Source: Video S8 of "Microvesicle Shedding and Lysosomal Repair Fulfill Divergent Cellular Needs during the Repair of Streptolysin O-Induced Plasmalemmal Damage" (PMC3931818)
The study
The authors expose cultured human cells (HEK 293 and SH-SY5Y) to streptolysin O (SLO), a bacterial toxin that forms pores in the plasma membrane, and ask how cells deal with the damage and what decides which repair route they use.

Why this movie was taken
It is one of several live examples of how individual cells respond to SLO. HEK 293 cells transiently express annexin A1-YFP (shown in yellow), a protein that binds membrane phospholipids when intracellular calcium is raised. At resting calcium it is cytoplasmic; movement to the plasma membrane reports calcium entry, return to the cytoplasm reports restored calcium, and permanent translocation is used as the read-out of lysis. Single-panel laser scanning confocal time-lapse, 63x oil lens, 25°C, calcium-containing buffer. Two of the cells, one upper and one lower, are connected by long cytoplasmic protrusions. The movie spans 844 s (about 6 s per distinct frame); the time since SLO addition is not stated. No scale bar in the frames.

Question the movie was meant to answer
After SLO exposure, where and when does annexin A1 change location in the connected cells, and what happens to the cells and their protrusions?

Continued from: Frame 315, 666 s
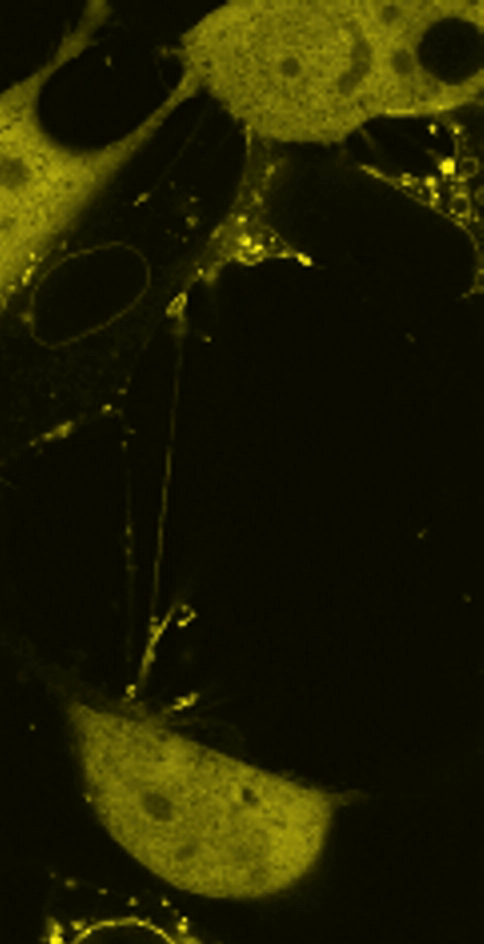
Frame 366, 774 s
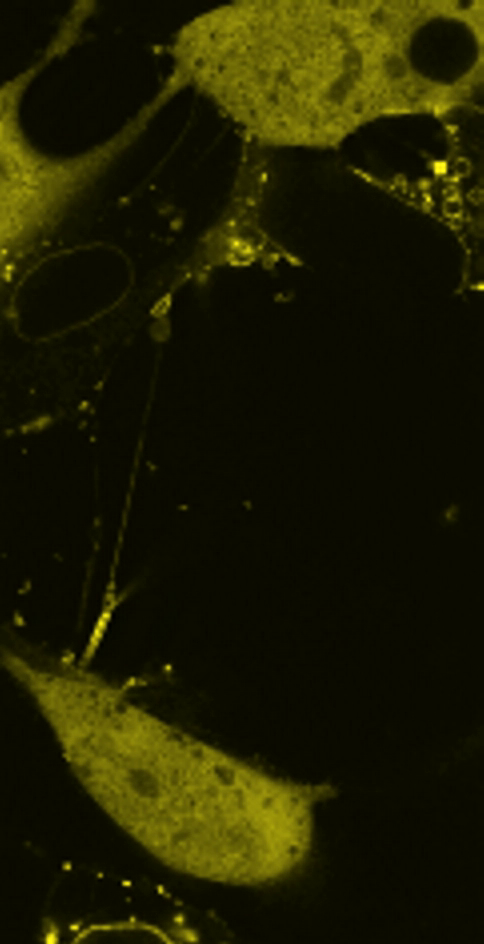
The lower cell is now actively reshaping, which suggests that it has come through the bridge injury with calcium control and a working cytoskeleton. From about 695 s it extends a tapering process sideways, into a thin flap already faintly present. Annexin A1 stays diffuse into the new process. The cell body travels with it: its nucleolus moves about equally toward the upper cell and sideways, swinging the tether's foot along. The tether may therefore still be pulling, but the sideways extension runs off its line and more likely reflects crawling or directed spreading.

The tether's foot compacts into a straighter, strongly labelled rod. A small hook beside it at 666 s is gone one scan later, so it was probably a drifting particle. Nearby labelled spikes keep changing shape without a rim spreading into the body, so calcium entry there remains local.

The remnant's dim disc is visible again from 683 s, so its earlier fading was probably a focus change rather than leakage. The left-hand neighbour's visible cytoplasm dims and shrinks without gaining a continuous rim, probably through withdrawal or focus rather than calcium entry. The upper cell holds its boundary, and its stub and the lysed neighbours show no recovery.

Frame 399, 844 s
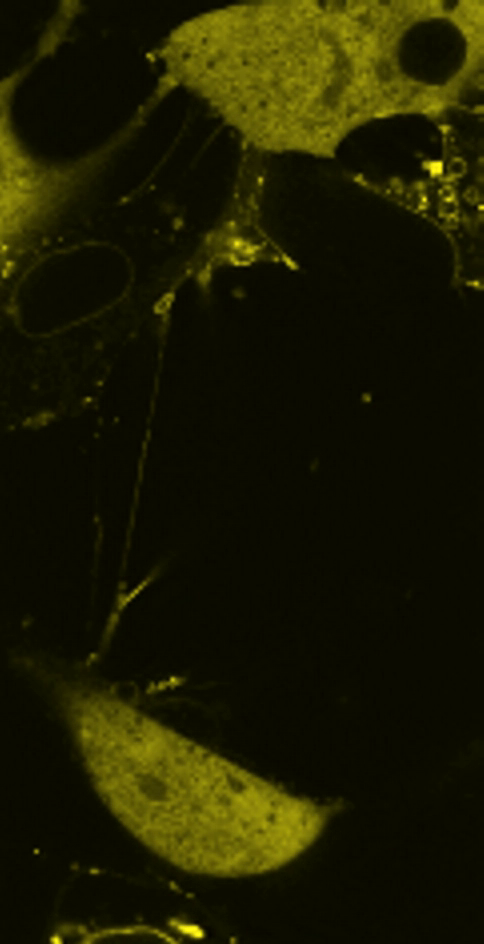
Both connected cells end the movie with calcium control in their bodies, while the bridge between them stays damaged. Annexin A1 remains diffuse in both, without a continuous rim. The lower cell's sideways process is probably being withdrawn: from about 800 s its cytoplasm dims and by 844 s ends in a rounded shoulder with a faint trail, while the opposite end becomes more pointed. The nucleolus shifts back the same way, which favours a real return of the cell body, so the earlier extension was perhaps a transient probe. Focus drift may exaggerate it, since the tether's foot, the lysed neighbour's beads and the left-hand neighbour's cytoplasm fade too while a side branch on the foot sharpens.

At the torn edge, the labelled spike kinks, shortens and by 831-844 s lies apart from the cytoplasm, and a thin annexin-rimmed ring appears beside it. This fits damaged membrane being vesiculated or shed, though a fine attachment could be missed. The tether persists, so separation is never shown to be complete. The upper cell's stub does not refill, and the lysed neighbours do not recover.

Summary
Low resting calcium keeps annexin A1-YFP cytoplasmic. SLO pores admit calcium, and annexin then binds acidic phospholipids, so the reporter maps where calcium control fails. In the connected cells it failed at the bridge. Annexin moved to bridge membrane from about 11 s, and by 51-55 s the strand had become annexin-rimmed rings. The lower cell's neck recoiled at 125 s, and the remnant settled beside the upper cell by 157 s, still joined to the lower cell by fine tethers. The upper protrusion's base flooded with annexin at about 245 s, shortened at 270 s and was diffuse again by 305-341 s. Its flanks labelled from about 350-365 s, its root flared once more for a single scan at 435 s, and the stub was then abandoned. Both bodies stayed diffuse to 844 s, probably because barriers formed at the necks while pumps cleared leaking calcium. The lower cell smoothed its torn edge, later extended a process and probably withdrew it. Meanwhile the right-hand neighbour (mostly 42-100 s), the lower-left cell (from 89 s) and the dim cell (about 150-182 s) translocated annexin without recovering, consistent with lysis. In other work with such toxins, annexin A1 moves only at high calcium and its translocation goes with failure to recover (PMC6420883).

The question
The movie answers this partly. It clearly shows where and when annexin moves: onto the connecting protrusions from 11 s, strongly by 68 s, and never as a continuous rim around either connected body (157, 450 and 844 s). Damaged protrusions vesiculate and collapse, and the lower cell draws back at 125 s, while both bodies keep calcium low enough to leave annexin diffuse. Only the upper protrusion's base shows a return of diffuse annexin, slowly after the 245 s entry and within about 6 s after the 435 s flare. The movie does not resolve the closures themselves, prove that annexin makes them, or show complete separation, because a tether persists to 844 s. A refocus at 68 s also limits comparison of bridge detail before and after it. Some shedding is probable, but release is rarely visible directly.

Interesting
First, the upper cell's boundary seems to close, reopen and re-form nearer the body (200-558 s). At both 245 s and 435 s the nearby cytoplasm dims by about 8% and then recovers, wholly or in part, while the far side barely changes, as if annexin were borrowed locally. Closure may be provisional, with the cell sacrificing more of the process when it fails. I am fairly confident of the two entries, less so of the closures. Repeated photobleaching of the stub, with a calcium dye, would test whether it remains continuous with the body.

Second, adjacent cells meet different fates: the right-hand neighbour loses control after labelling first at its process, while the upper cell beside it survives. Narrow necks, pore load or annexin level could decide this. The difference is clear, its cause is not. Labelled SLO, measured expression and cells grown on micropatterns with defined necks could separate these.

Third, annexin-labelled tethers outlast the break, and a bright streak of the torn bridge stays beside the lower cell as part of the foot, while that cell's body stays diffuse. The main one may be a membrane tube sealed or narrowed at its base. I am confident that it persists, not about its structure. Actin and membrane markers, laser cutting and correlative electron microscopy would test this.

